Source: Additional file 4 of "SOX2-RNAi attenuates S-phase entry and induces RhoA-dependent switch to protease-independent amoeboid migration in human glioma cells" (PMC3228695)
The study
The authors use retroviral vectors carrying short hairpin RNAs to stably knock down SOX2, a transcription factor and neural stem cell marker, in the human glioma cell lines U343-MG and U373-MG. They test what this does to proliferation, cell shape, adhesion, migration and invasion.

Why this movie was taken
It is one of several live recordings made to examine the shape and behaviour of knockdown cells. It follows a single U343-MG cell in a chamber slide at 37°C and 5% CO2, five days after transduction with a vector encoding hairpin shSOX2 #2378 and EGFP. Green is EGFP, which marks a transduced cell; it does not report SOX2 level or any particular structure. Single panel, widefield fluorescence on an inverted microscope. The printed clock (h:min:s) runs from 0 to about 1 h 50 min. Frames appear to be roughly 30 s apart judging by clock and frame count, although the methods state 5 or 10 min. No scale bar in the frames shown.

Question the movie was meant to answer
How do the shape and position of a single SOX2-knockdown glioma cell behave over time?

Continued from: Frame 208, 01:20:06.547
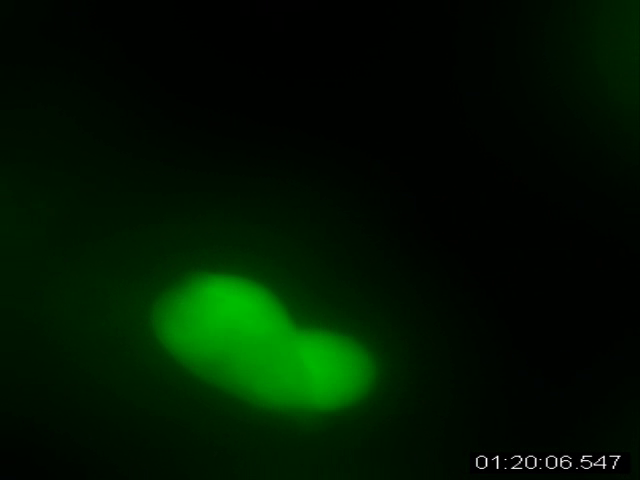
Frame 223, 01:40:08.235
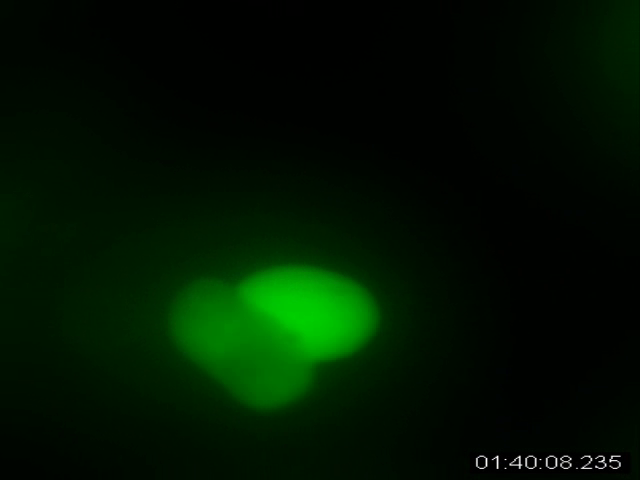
The cell bunches up, then separates into parts of very unequal EGFP brightness. By 1:30 the notch is gone and the cell is nearly a fifth shorter, with a saturated oval over a dim cap on the opposite side. By 1:40 an oval of similar size lies about two-thirds of its own length away, across a sharp oblique boundary from a dimmer, two-lobed part. The neighbours stay still.

Actomyosin contraction probably gathered the cytoplasm into one thick mass, then drove it into a different weak region, leaving the remainder thinner. Soluble EGFP should even out through open cytoplasm, so the step reflects thickness, overlap or a membrane between the parts. Rolling could also carry a thick lobe across.

The 1:20 preference for simple flank contraction now looks too narrow: overlap better explains both boundaries. The cell's summed EGFP stays within the range seen earlier in this recording, so a second bright cell has probably not arrived, although two overlapping cells throughout or unequal cytokinesis are not excluded. No furrow closes and no daughters part. Vigorous blebbing in early death also fits, but strong EGFP retention argues against rupture.

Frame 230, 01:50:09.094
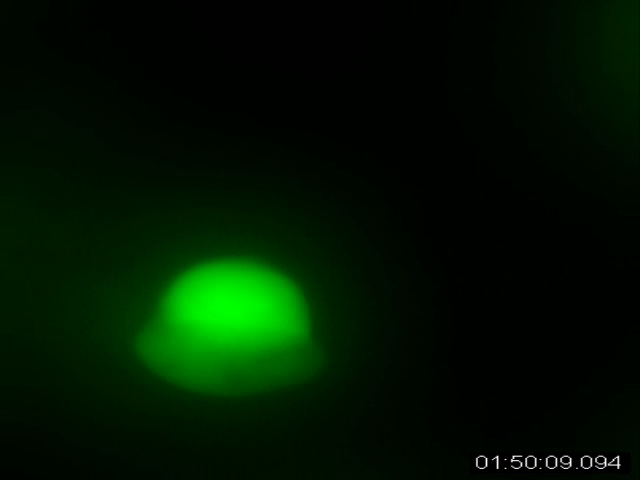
The cell draws its parts together and swings them round. The two dim lobes are gone, replaced by a shallow skirt with a blunt corner on each side, and the bright oval has become a dome on top of it, shifted by about half its length. The boundary between them turns about 40°, while the neighbours hold still.

Rolling of the whole mass could explain the turn, but the lost lobes need real deformation, probably actomyosin pulling cytoplasm into one thick mass again. EGFP saturates in the dome and now grades more gently into the skirt, which suits a thickness step in continuous cytoplasm somewhat better than two separate bodies, though defocus could soften it. Summed EGFP again shows no jump that would mark an arriving bright cell. Because a bright and a dim part persist, incomplete division stays possible; no gap opens.

The skirt might be thin spreading cytoplasm, but no lamellipodium is resolved. The cell remains restless and poorly spread, without visible rupture. Without a control, SOX2 loss cannot be assigned as the cause.

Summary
A glioma cell's shape reflects a balance between actin protrusion, integrin adhesion and actomyosin contraction. The hairpin against SOX2 could alter these only indirectly, through gene expression; EGFP marks transduction, not SOX2 level. This cell never resolves a lamellipodium and stays compact and poorly spread. The clock restarts, giving two recordings (2:30 and 1:50) separated by an unknown gap.

In the first, the smooth ovoid shortens by 0:10, moves bodily until 1:00, then stays elongated nearly in place to 1:40. It moves bodily again as it bunches up, ending about 60% of its length away by 2:00. It lengthens at 2:10 and forms a teardrop at 2:20 and a necked lobe at 2:30.

In the second, the lobe is gone by 0:10. The cell stretches at 0:30, collapses by 0:40, and moves its EGFP-filled bulk into one end at 1:00 and back by 1:10. It kinks at 1:20 and shows sharply unequal bright and dim parts at 1:40 to 1:50. Uneven cortical contraction probably drives this, but rolling remains possible. Bleb growth in other cells depends on actomyosin contraction (PMC9337749), and the study's companion movie is described as showing that the ROCK inhibitor Y27632 blocks protrusions in such knockdown cells; this cell was not tested. No completed division or rupture is seen.

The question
The movie answers this partly. Descriptively it is clear: this cell holds neither a stable shape nor a stable position. It goes from ovoid (first 0:00) to elongated ellipse (1:10), teardrop (2:20), wedge (second 0:50) and dome over a skirt (1:50). Its centre lies about four-fifths of a starting length away by first 1:10, about one length at 2:10, and about three-quarters at the end, after a summed path of about five lengths. That suggests wandering, not directed migration.

The clock's digits look stretched sideways compared with the companion movies, so lengths, widths and angles hold only within this image.

Whether it crawls, rolls or drifts is unresolved, because ten-minute steps and widefield blur hide the mechanism. The companion movies opened also follow knockdown cells, so they supply no control, and the movie cannot show that SOX2 loss causes this behaviour.

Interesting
1. The cell's bulk seems to shuttle between its ends (first 2:10 to 2:30; second 0:10, 1:00, 1:10). This could be alternating cortical contraction in a weakly attached cell. Confidence is moderate. Confocal stacks every few seconds with F-actin and myosin reporters, plus a ROCK inhibitor or blebbistatin on this behaviour, would separate flow from rolling.

2. The cell translocates in two main bouts (first 0:30 to 1:00 and 1:40 to 2:00), parted by some 40 minutes nearly in place; the second recording shows shorter shifts and much reshaping. A few short-lived contacts could explain this. Confidence is low. TIRF of paxillin, gentle flow, and scrambled-hairpin and SOX2-rescue controls would test attachment and its dependence on SOX2.

3. A sharp EGFP step separates bright and dim parts at second 1:20 to 1:40 and softens by 1:50. It could be a thickness step or fold in one cell, two overlapping cells, or stalled division. One deformed cell is favoured, because summed EGFP does not jump as an arriving bright cell would require, and this cell's lobe at first 2:30 had a similar edge yet was taken back. Confidence is low to moderate. Membrane and DNA dyes would count cells and nuclei, photobleaching one part would test cytoplasmic continuity, and a caspase reporter would check for early death.

